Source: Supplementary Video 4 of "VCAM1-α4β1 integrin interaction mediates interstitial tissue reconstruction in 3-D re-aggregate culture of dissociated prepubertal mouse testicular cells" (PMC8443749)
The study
The authors dissociate testes of prepubertal mice, let the cells re-aggregate in culture, and test what integrins and the adhesion protein VCAM1 do in the rebuilding of interstitial tissue, which contains hormone-producing Leydig cells and CD34+ mesenchymal (stromal) cells.

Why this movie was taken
It is the VCAM1-antibody condition in a live-imaging set that also includes control antibodies and integrin antibodies. Leydig cells sorted from Ad4BP-BAC-EGFP mice (green, EGFP; considered mostly adult-type) and GFP-negative CD34+ cells (bright field only) were each treated with function-blocking VCAM1 antibody, then put together on a collagen-coated glass dish at 34 °C. Single panel: GFP merged with bright field, a confocal slice and not a projection, ×10 objective, images collected every 15 min. The printed clock runs from 0 to about 24 h. Scale bar 105 µm.

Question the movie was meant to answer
With VCAM1 antibody present, how do Leydig cells and CD34+ cells arrange themselves, change shape and move relative to each other over a day?

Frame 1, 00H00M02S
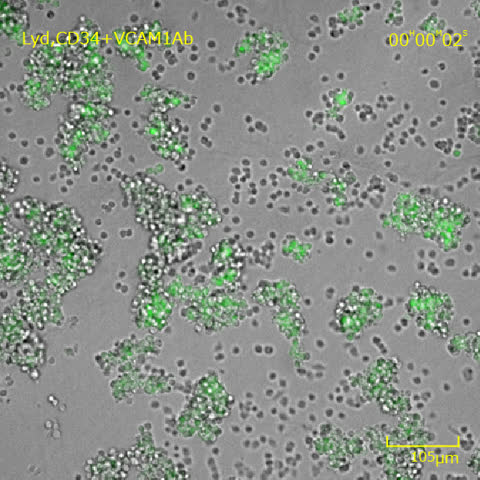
In the testis interstitium, Leydig cells make androgens beside CD34+ stromal cells, which in the intact organ are typically thin and elongated and form a supporting mesh around vessels and tubules. To rebuild that arrangement after dissociation, the cells must grip the collagen, mainly through integrins, and also hold one another. VCAM1 is an immunoglobulin-family adhesion protein whose best-known partner is α4β1 integrin on a neighbouring cell. The antibody should therefore weaken one cell–cell link while leaving collagen-binding integrins free, so the movie tests whether the two cell types can still spread, migrate and organise together without it.

At the start, the cells have not yet built tissue. Nearly all are round, about 10 µm across, with no visible protrusions, as expected of freshly plated cells that have not spread on collagen. Many already sit in irregular clumps, some over 100 µm long, where EGFP-positive Leydig cells are interspersed with unlabelled cells in patches rather than sorted into a core and rim. Most single cells between clumps lack EGFP and are probably CD34+ cells, although one confocal slice can miss Leydig signal. This early clumping could reflect settling or VCAM1-independent adhesion, so it does not yet show whether the block works.

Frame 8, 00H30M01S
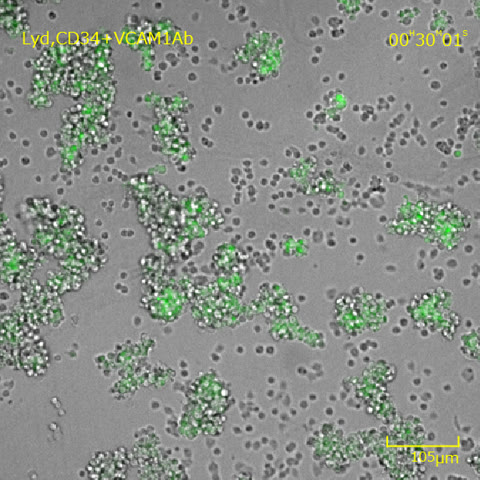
The clumps are behaving as cohesive but loosely anchored bodies, while most single cells already seem held by the dish. Over 30 min many isolated, EGFP-negative cells barely move, yet neighbouring clumps shift and reshape as units. One elongated Leydig-containing clump swings its tail sideways and touches the clump beside it, a Leydig-rich patch nearby rounds up, and a gap widens within a large mixed clump. Individual cells stay round throughout these clumps, so the reshaping does not come from cells spreading or elongating.

Cell–cell adhesion that survives the antibody, perhaps through cadherins, together with cortical actomyosin tension, could make ragged clumps compact. Settling or gentle fluid flow could also swing poorly attached clumps, so active pulling is not established. A few single cells now look paler and less round, possibly the start of integrin-based spreading on collagen. Leydig cells and unlabelled cells remain mixed, with no sorting yet.

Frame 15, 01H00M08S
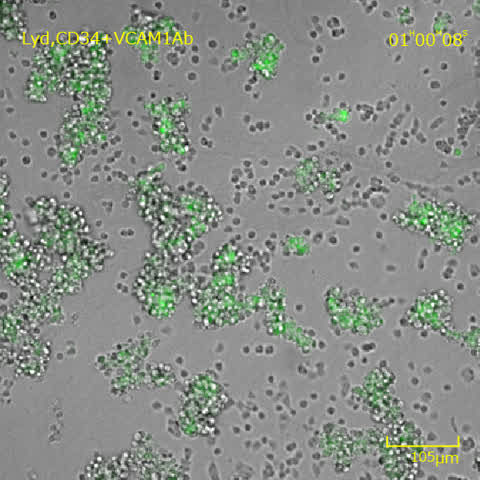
The unlabelled single cells are starting to grip and spread on the collagen, while the clumps still behave as loosely anchored, cohesive masses. Several isolated EGFP-negative cells, probably CD34+, have gone from round to oval or short spindles while staying almost in place. Spreading without travel fits integrins engaging collagen and actin pushing the cell edge outward. VCAM1 antibody does not slow this first step: free cells in the matching control-antibody movie are equally short and oval at 1 h. What differs is company. Here the free cells lie mostly singly or in short files, whereas the control field already holds many in multicellular islands. That fits weakened adhesion between CD34+ cells, since VCAM1 antibody also blocks re-aggregation of purified CD34+ cells (PMC9455925), although plating could differ between single fields.

The clumps gain and rearrange contacts. A Leydig-containing clump now reaches its neighbour through a narrow bridge of cells, a small EGFP-positive body touches an arm tip of the large mixed clump beside it, and the gap that had widened inside another clump has shrunk to a small pore. That reversal suggests flexible, shifting contacts rather than steady tearing. Residual adhesion must hold these cells together, but settling or drift could still bring clumps into contact. Leydig and unlabelled cells remain intermixed.

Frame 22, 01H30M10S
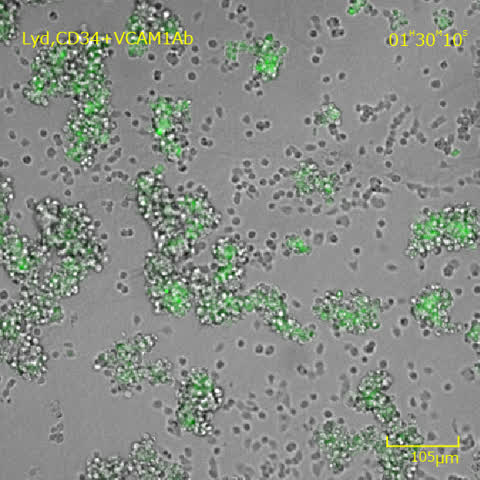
The clumps are coalescing and compacting, so enough adhesion remains under VCAM1 antibody to join and pull in groups of cells. The lower mass of the central mixed cluster moves about 15–20 µm toward its Leydig-rich neighbour and closes much of the gap between them, and the narrow bridge to the elongated clump beyond thickens into a broad junction. Elsewhere a small Leydig-containing strand gathers into a ball, and a larger clump draws in its pointed end.

Nearby single cells hardly move, which argues against a drift of the whole culture, although weakly anchored clumps could still be nudged by fluid. Cadherin-type contacts and actomyosin tension would probably reduce exposed surface in this way, but neither is visible here. Compaction is not uniform, since another clump widens.

A few unlabelled cells, probably CD34+, are slightly longer on the collagen, while cells in the clumps stay round and Leydig cells remain intermixed. Clump assembly is therefore outpacing spreading and sorting.

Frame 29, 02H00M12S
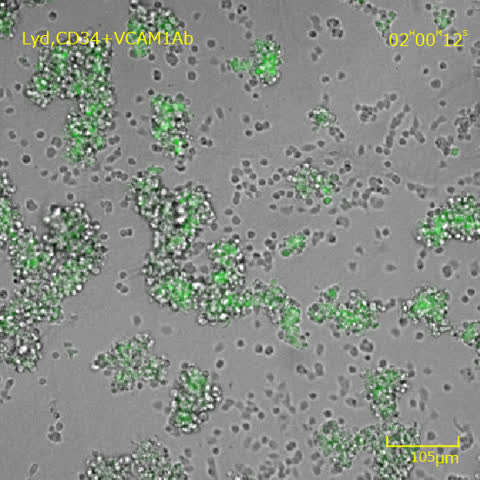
The clumps are still rounding off and filling their notches, which suggests that contacts surviving VCAM1 antibody let cells shift and re-bond inside a cohesive mass. In the large mixed clump farthest from the free spindles, the cleft between its two arms fills in. The three-lobed clump below it first opens slightly, then draws its lobes together. Such back-and-forth fits flexible attachments under tension, probably cadherin contacts and actomyosin, more than steady one-way contraction.

Closure is not universal: the central cluster keeps an open pocket between its arms, so the closing noted there earlier was only partial. Its Leydig-rich tail swings away from the neighbouring clump rather than joining it, and another Leydig-rich clump shifts and tilts about 15 µm, so clumps remain weakly anchored. Fluid could contribute to these swings.

Unlabelled single cells, probably CD34+, stay nearly fixed, and their short spindles lengthen little. No clump is visibly sending spread cells onto the collagen, and Leydig cells remain mixed with unlabelled ones.

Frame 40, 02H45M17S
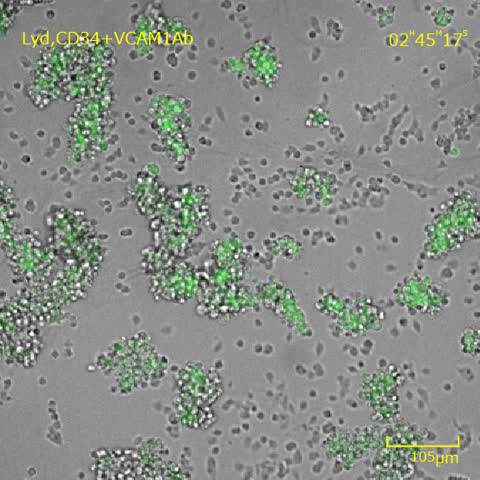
The clumps are still compacting under VCAM1 antibody, but some of their links give way, so residual adhesion holds groups together without making every contact permanent. In the central cluster, the lower mass draws up about 10 µm toward the arms and the open pocket shrinks. The three-lobed clump fills its notches into a blunter outline. On the other side, the junction to the Leydig-rich tail, earlier described as broad, thins to a narrow neck, and a compact Leydig-rich clump pulls in its trailing end and parts from the clump beyond it.

Inward tension within each clump, probably cortical actomyosin acting through remaining cadherin-type contacts, could both round the masses and strain thin bridges. Passive drift could also separate weakly anchored clumps, one of which again tilts as a unit.

Unlabelled single cells, probably CD34+, remain nearly fixed; a few spindles look longer and some lie end to end in short rows. Cells in clumps stay round, and Leydig cells remain unsorted.

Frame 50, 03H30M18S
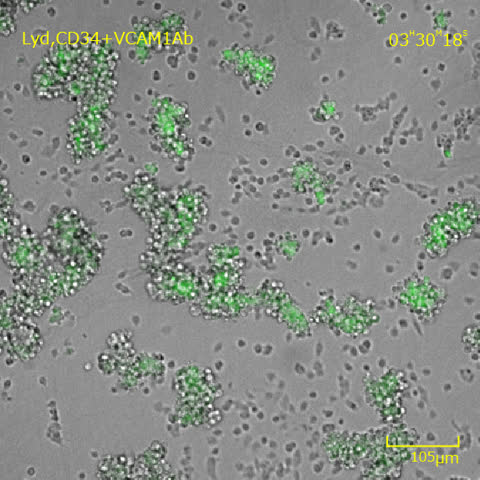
The clumps keep trading contacts under VCAM1 antibody, gaining some and losing others, so their remaining adhesion is enough for fusion but not yet for a stable shape. A small EGFP-positive satellite is drawn into the Leydig-rich clump beside it, making one elongated body. The Leydig-rich tail of the central cluster broadens and closes most of the gap to the next clump, and the two-lobed clump fills its waist. In the opposite direction, the three-lobed clump that had become blunt steadily splits open into lobes around a deep notch, so that earlier compaction was not permanent.

Cortical tension could do both: it rounds cells into local masses, and where links between masses are weak, probably sparse cadherin contacts, each lobe contracts on its own. Passive shifts of poorly anchored clumps may add to this.

Unlabelled single cells, probably CD34+, hardly move or lengthen further, so their spreading remains slow. Leydig cells stay patchy within mixed clumps, without clear sorting.

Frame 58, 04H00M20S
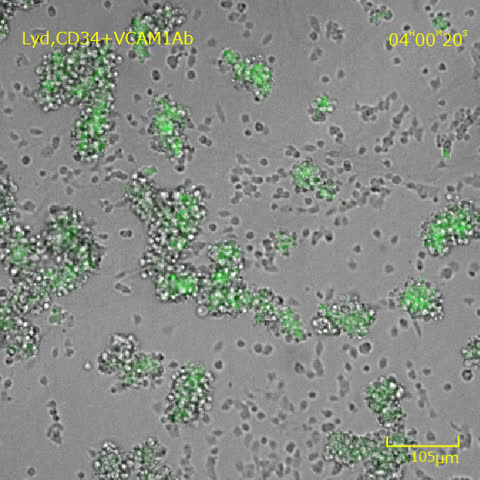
The clumps are mostly tightening locally rather than merging, so adhesion remaining under VCAM1 antibody still lets cells pull together within each mass. The two-lobed clump narrows and draws in the loose cells at its base. The Leydig-containing clump near the large mixed mass gathers its upper part into a ball above a short neck, and a small trailing EGFP-positive strand shortens toward its parent clump. Cortical actomyosin acting through surviving contacts, probably cadherins, would explain this rounding and leave necks where links are sparse.

Larger masses flex without fusing: one arm of the large mixed clump swings about 15 µm, while its other lobe becomes slimmer. The central cluster's Leydig-rich tail stays attached but does not join the next clump, despite their earlier approach. Passive motion could contribute to these swings.

Unlabelled single cells, probably CD34+, remain nearly stationary, with little further spreading. No spread cells visibly emerge from the clumps, and Leydig cells remain patchily mixed.

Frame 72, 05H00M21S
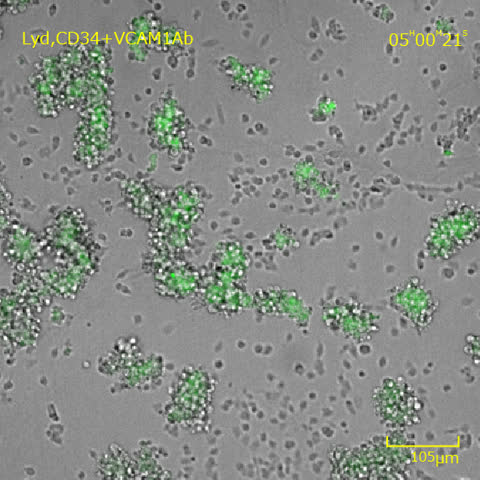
The clumps are still rounding up under VCAM1 antibody, while some free cells begin to change shape on the collagen. The Leydig-containing clump beside the large mixed mass first stretches into a narrow body, then draws its neck into a single rounded mass, and another fills its bend to become a smooth ellipse. Residual adhesion and cortical tension probably drive both changes. The central cluster's Leydig-rich tail shortens behind a thin neck and lifts away from the next clump, so tightening again costs links between masses.

Among the unlabelled cells, probably CD34+, one end-to-end row has thinned and lengthened, the clearest elongation so far. This fits integrin-based traction, which the antibody should leave intact, though most of their neighbours barely change. The small EGFP-positive body that had sat on an arm tip of the central cluster since the first hour loses that contact as the tip draws back. On its own this body, one or a few Leydig cells, rounds up, then turns and stretches to about 20–25 µm, so at least some Leydig-lineage cells can reshape outside a clump. Within clumps there is still no clear sorting.

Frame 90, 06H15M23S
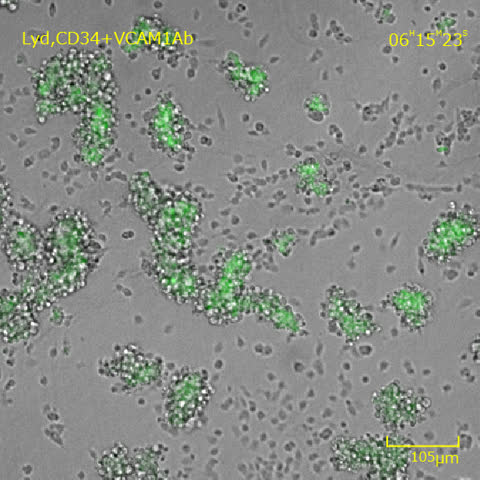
A Leydig-lineage body rejoins a mixed clump despite VCAM1 antibody, so this block does not prevent a contact from re-forming or the body from being taken in. The EGFP-positive body, which had touched this arm of the central cluster earlier and then lost it, swings most of a quarter turn and approaches the arm again, whose tip also bends toward it. They touch by about 5 h 45 min, and by 6 h 15 min the elongated body has merged into the tip and no longer stands out. Because both sides move, the body may have crawled, been pulled by a fine process, or been brushed by the swinging arm.

The clumps also tighten. The thin neck to the central cluster's Leydig-rich tail thickens again, and a notched two-lobed clump becomes more compact, as surviving adhesion with cortical tension would produce. In a few rounded clumps EGFP now lies more centrally, with unlabelled cells at the rim, a tentative hint of sorting that one confocal slice cannot settle.

A few unlabelled cells, probably CD34+, look thinner and longer on the collagen, but most barely move.

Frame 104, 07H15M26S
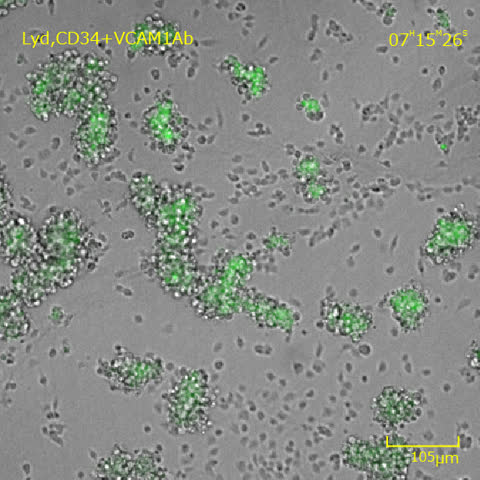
The clumps are rounding into local masses, and the hint of sorting is somewhat stronger. The arm of the large mixed clump shortens into an egg-shaped, Leydig-rich body behind a slight waist, and its previously exposed EGFP-positive tip now has unlabelled cells around it. Several compact clumps likewise show EGFP inside an unlabelled rim. Differences in adhesion or cortical tension between cell types could produce this without VCAM1, but other focal planes could change the picture.

Rounding also pinches: a small two-lobed clump draws into two Leydig-containing balls joined by a thin neck. Beside another large clump, a few darker unlabelled cells, probably CD34+, stay in place as the mass withdraws about 10 µm, so integrins may hold edge cells to collagen more firmly than neighbours hold them.

Free unlabelled cells barely move. The row that had seemed the clearest elongation now looks beaded with short cells, so that stretch was not sustained.

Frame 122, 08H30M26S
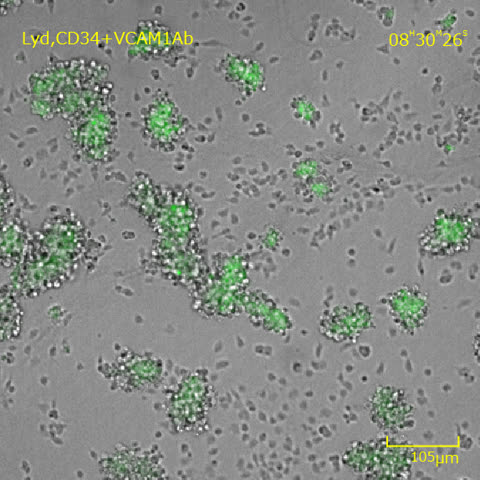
Free unlabelled cells, probably CD34+, are beginning to let go of one another on the collagen while the clumps keep contracting. Gaps open along a row that had been continuous, its cells flattening one by one. Nearby, one cell becomes angular with a thin process and another changes from oval to triangular. These shapes fit integrin-anchored edges pulled by actomyosin, so VCAM1 block permits protrusion, although most cells stay short and shift only about 2 µm in two hours.

Among the clumps, a Leydig-rich one with a tapering tail shortens into a compact mass, and the small strand beside the central cluster gathers into a ball about 20–25 µm across. The cluster's lower mass draws up toward the Leydig-rich branch, leaving darker edge cells behind. Like those noted earlier beside another clump, they seem to hold collagen more firmly than the mass does.

Sorting advances in several places. One clump has a rounder Leydig-rich end beside a largely unlabelled tail, and the large elongated mass near the edge now has a band of EGFP inside an unlabelled border, while the other large masses remain patchier. The two-ball clump has not re-fused, so tightening still does not guarantee merging.

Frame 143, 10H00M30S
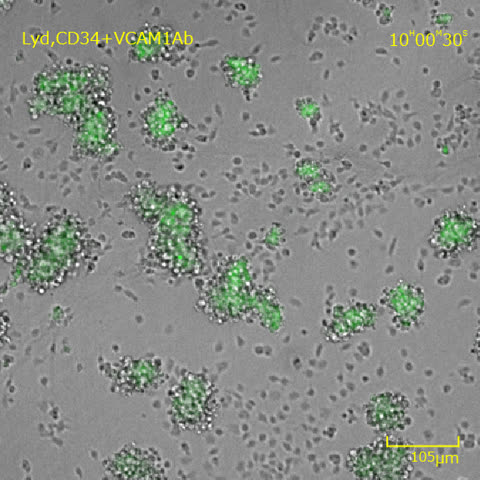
The central cluster breaks in two, so the contacts left under VCAM1 antibody can round cells into local masses but cannot keep every mass joined. Its upper body contracts into a smooth, thick column while the Leydig-rich branch gathers the other way and shortens its tail. The neck between them narrows and has parted at about 10 h, leaving only scattered cells in the gap. Cortical actomyosin pulling within each mass probably overcame a sparse bridge, although passive movement could have helped.

The large mixed clump toward the edge likewise tightens into an ellipse and draws away from its neighbour, leaving a small EGFP-positive strand behind. Several rounder clumps now show EGFP-positive cells more clearly inside an unlabelled rim, which supports partial sorting within this focal plane.

The free unlabelled cells, probably CD34+, are dispersing. Rows that ran end to end earlier come apart into single, paler and flatter cells with gaps between them. Each cell moves only a few micrometres, so this is spacing out rather than directed migration. Weak cell–cell adhesion against firm grip on collagen could cause it, but islands in the control-antibody movie break up at the same stage, so loss of VCAM1 adhesion is not needed to explain it.

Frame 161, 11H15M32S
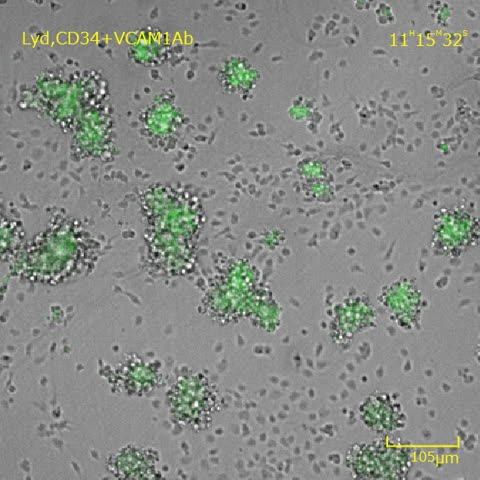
The clumps keep folding their projections into compact bodies, so adhesion remaining under VCAM1 antibody still supports tightening within a mass. The upper body of the broken central cluster gradually draws in its side arm and fills the notch, becoming a blunt block, but it does not re-fuse with the Leydig-rich branch. A smaller elongated mixed clump likewise shortens into a rounder mass. Cortical actomyosin pulling through surviving contacts would explain both.

Sorting becomes clearer in places: the ellipse near the edge turns and now has a smooth EGFP-positive interior inside a thick unlabelled rim. In the large mixed clump, Leydig cells gather inward while unlabelled cells form lobes at two corners, though one slice cannot exclude cells moving out of focus.

A few free unlabelled cells, probably CD34+, extend thin processes on the collagen, including a longer spindle below the ellipse and cells in the gap of the broken cluster. They are exceptions. Most of the population is settling into short, pale, flattened cells that hardly move, and clearly elongated cells are no commoner than a few hours ago, so attachment to collagen is leading to flattening more than to polarised migration.

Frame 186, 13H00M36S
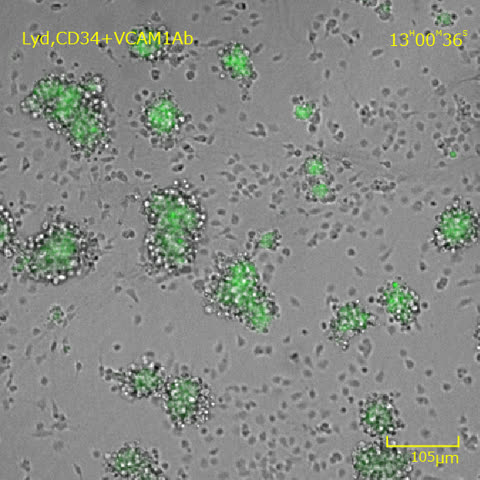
The clumps are settling into smoother bodies with Leydig cells inside, so Leydig and unlabelled cells can still co-organise partly under VCAM1 antibody. The large mixed clump gradually draws its lower lobe in and fills its waist, and the Leydig-rich branch of the broken cluster folds its tail into one oblique body, with unlabelled cells now along its flank. Several rounder clumps show a clearer EGFP-positive interior inside an unlabelled rim. Differences in residual adhesion and cortical tension probably drive this, although one slice cannot exclude focus shifts. Clumps in the control-antibody movie have comparable cores and rims by this time, so this sorting is not peculiar to the block.

Two neighbouring mixed clumps approach each other and touch through their unlabelled rims, so new contacts still form. The small two-ball clump, however, does not re-fuse. A Leydig-rich clump shifts about 20 µm, leaving unlabelled cells trailing behind, again consistent with stronger grip on collagen at the edge.

The free unlabelled cells, probably CD34+, have finished separating from their rows and now lie flat and roughly evenly spaced. They still move only about 2 µm in two hours, and very few are elongated, so they coat the collagen as individuals rather than linking into a stromal mesh.

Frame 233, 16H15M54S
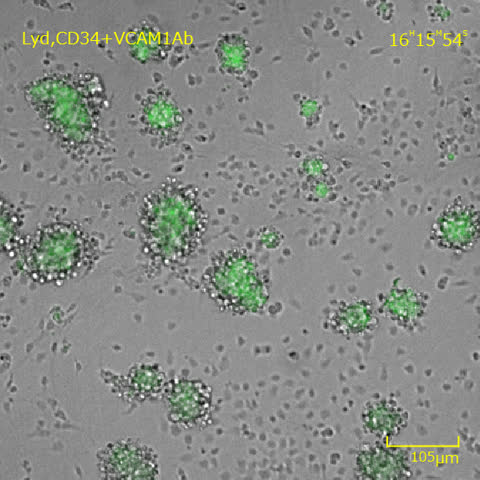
The clumps are finishing internal fusion: lobes within a mass merge into one Leydig core while separate masses stay apart. The upper body of the broken central cluster fills its side notch by about 14 h 30 min and becomes egg-shaped, its EGFP-positive interior enclosed by a thickening unlabelled rim. The Leydig-rich branch draws in its tail by about 15–20 µm, leaving a few unlabelled cells beyond its tip, and the large mixed clump fills the waist between its EGFP-positive lobes, shedding or leaving behind small cells along its lower edge. Residual adhesion and cortical tension would explain this core-and-rim arrangement without much VCAM1 function, within the limits of one slice.

The pair that touched at 13 h remains joined at the rims with separate cores, and the two-ball clump still has not re-fused. A loose string of unlabelled cells lies between the broken cluster's halves without pulling them together.

A few free cells, probably CD34+, show longer processes, but most remain short and nearly stationary, so no spread stromal network has formed.

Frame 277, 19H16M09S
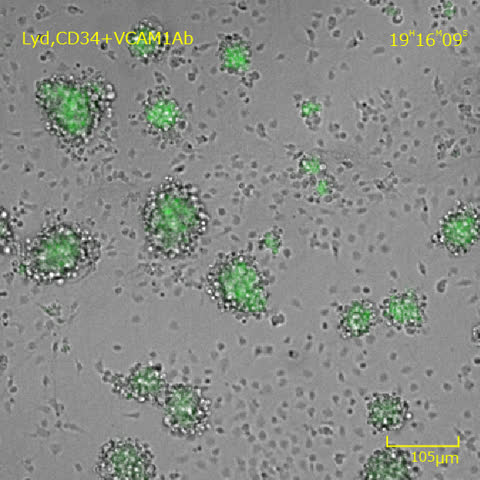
The clumps keep rounding internally, but separate clumps lose contacts, so adhesion left under VCAM1 antibody holds each mass better than it holds neighbours together. The large mixed clump steadily draws in its pointed end by about 15–20 µm, and its long Leydig core shortens into a wedge. Unlabelled cells stay put below it, probably gripping collagen. The upper body of the broken central cluster also rounds up, and the loose string toward the Leydig-rich branch breaks into scattered cells, so that bridge never carried enough tension to reunite them.

Elsewhere, the ellipse near the edge and its neighbour part at their rims, and two other rim-touching clumps separate as each compacts. Other pairs remain close with separate cores. Cortical tension within each mass, acting against sparse rim contacts, would explain this.

Rim cells stay round, without flattening into a sheath. Free unlabelled cells, probably CD34+, still barely travel or elongate. One isolated EGFP-positive body vanishes late, through death or leaving the focal plane.

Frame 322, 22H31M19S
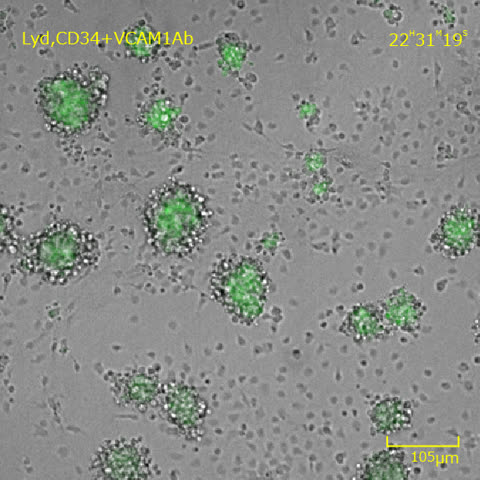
The Leydig cores are rounding off inside unlabelled rims, so the cells in each mass still rearrange late in the day under VCAM1 antibody. The large mixed clump gradually turns its wedge-shaped core into a near-circle, its lower end rising another 10–15 µm while a patch of unlabelled cells stays behind on the collagen. The Leydig-rich branch of the broken cluster also becomes a smoother ellipse, with rim cells now lining more of its previously exposed tip. Surviving adhesion and cortical tension probably drive both changes.

Two neighbouring mixed clumps close a gap of about 10 µm and touch at their rims, so contact can still form late, but their cores stay separate. The two-ball clump remains unfused.

Beside some small clumps, a few unlabelled cells, probably CD34+, show longer, thinner processes, consistent with integrin-based traction. Most free cells remain short, flat and nearly stationary, and rim cells remain round, so the block condition yields core-and-rim aggregates without a spread stromal network. The control-antibody movie shows the same lack of network and equally short free cells at this stage, so the shortfall cannot be put down to VCAM1. Free cells do shift less here, about 2 µm against 3 µm in two hours, a modest difference from one field each.

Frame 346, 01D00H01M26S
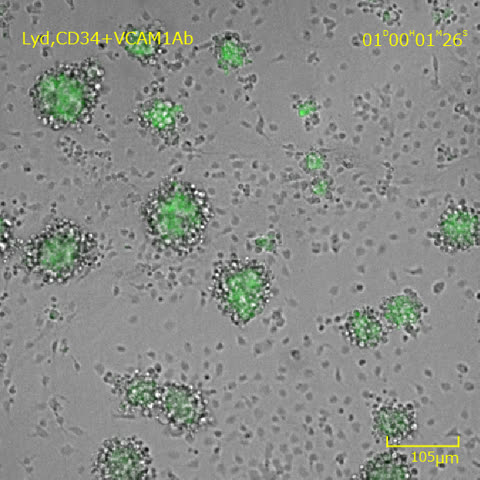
After a day under VCAM1 antibody, the clumps keep their Leydig cores inside unlabelled rims, but they still flex and slide. The large mixed clump moves about 10 µm away from the unlabelled patch beneath it and opens a clear gap, while a knot of rim cells on its flank bulges into a bud. The patch stays put, so its grip on collagen, probably through integrins, outlasts its links to the clump, unless some of these small dark bodies are dying cells.

The Leydig-rich branch of the broken cluster, smoothed to an ellipse earlier, now widens at one end and tapers at the other, where its rim is thin, so rounding and enclosure remain reversible. Two neighbouring clumps press closer along their rims with separate cores, another pair's contact narrows, and the two-ball clump stays unfused.

Free unlabelled cells, probably CD34+, mostly stay short, flat and stationary, with a few thin spindles, and show no net approach to the clumps. In published work, CD34+ cells extend processes toward such clumps and enter them, and VCAM1 antibody suppresses this (PMC9455925); the immobility here fits that. Clump compaction, Leydig cores and the absence of a stromal network look much the same with control antibody at 24 h, so VCAM1 is not clearly required for any of these, assuming the block is effective.

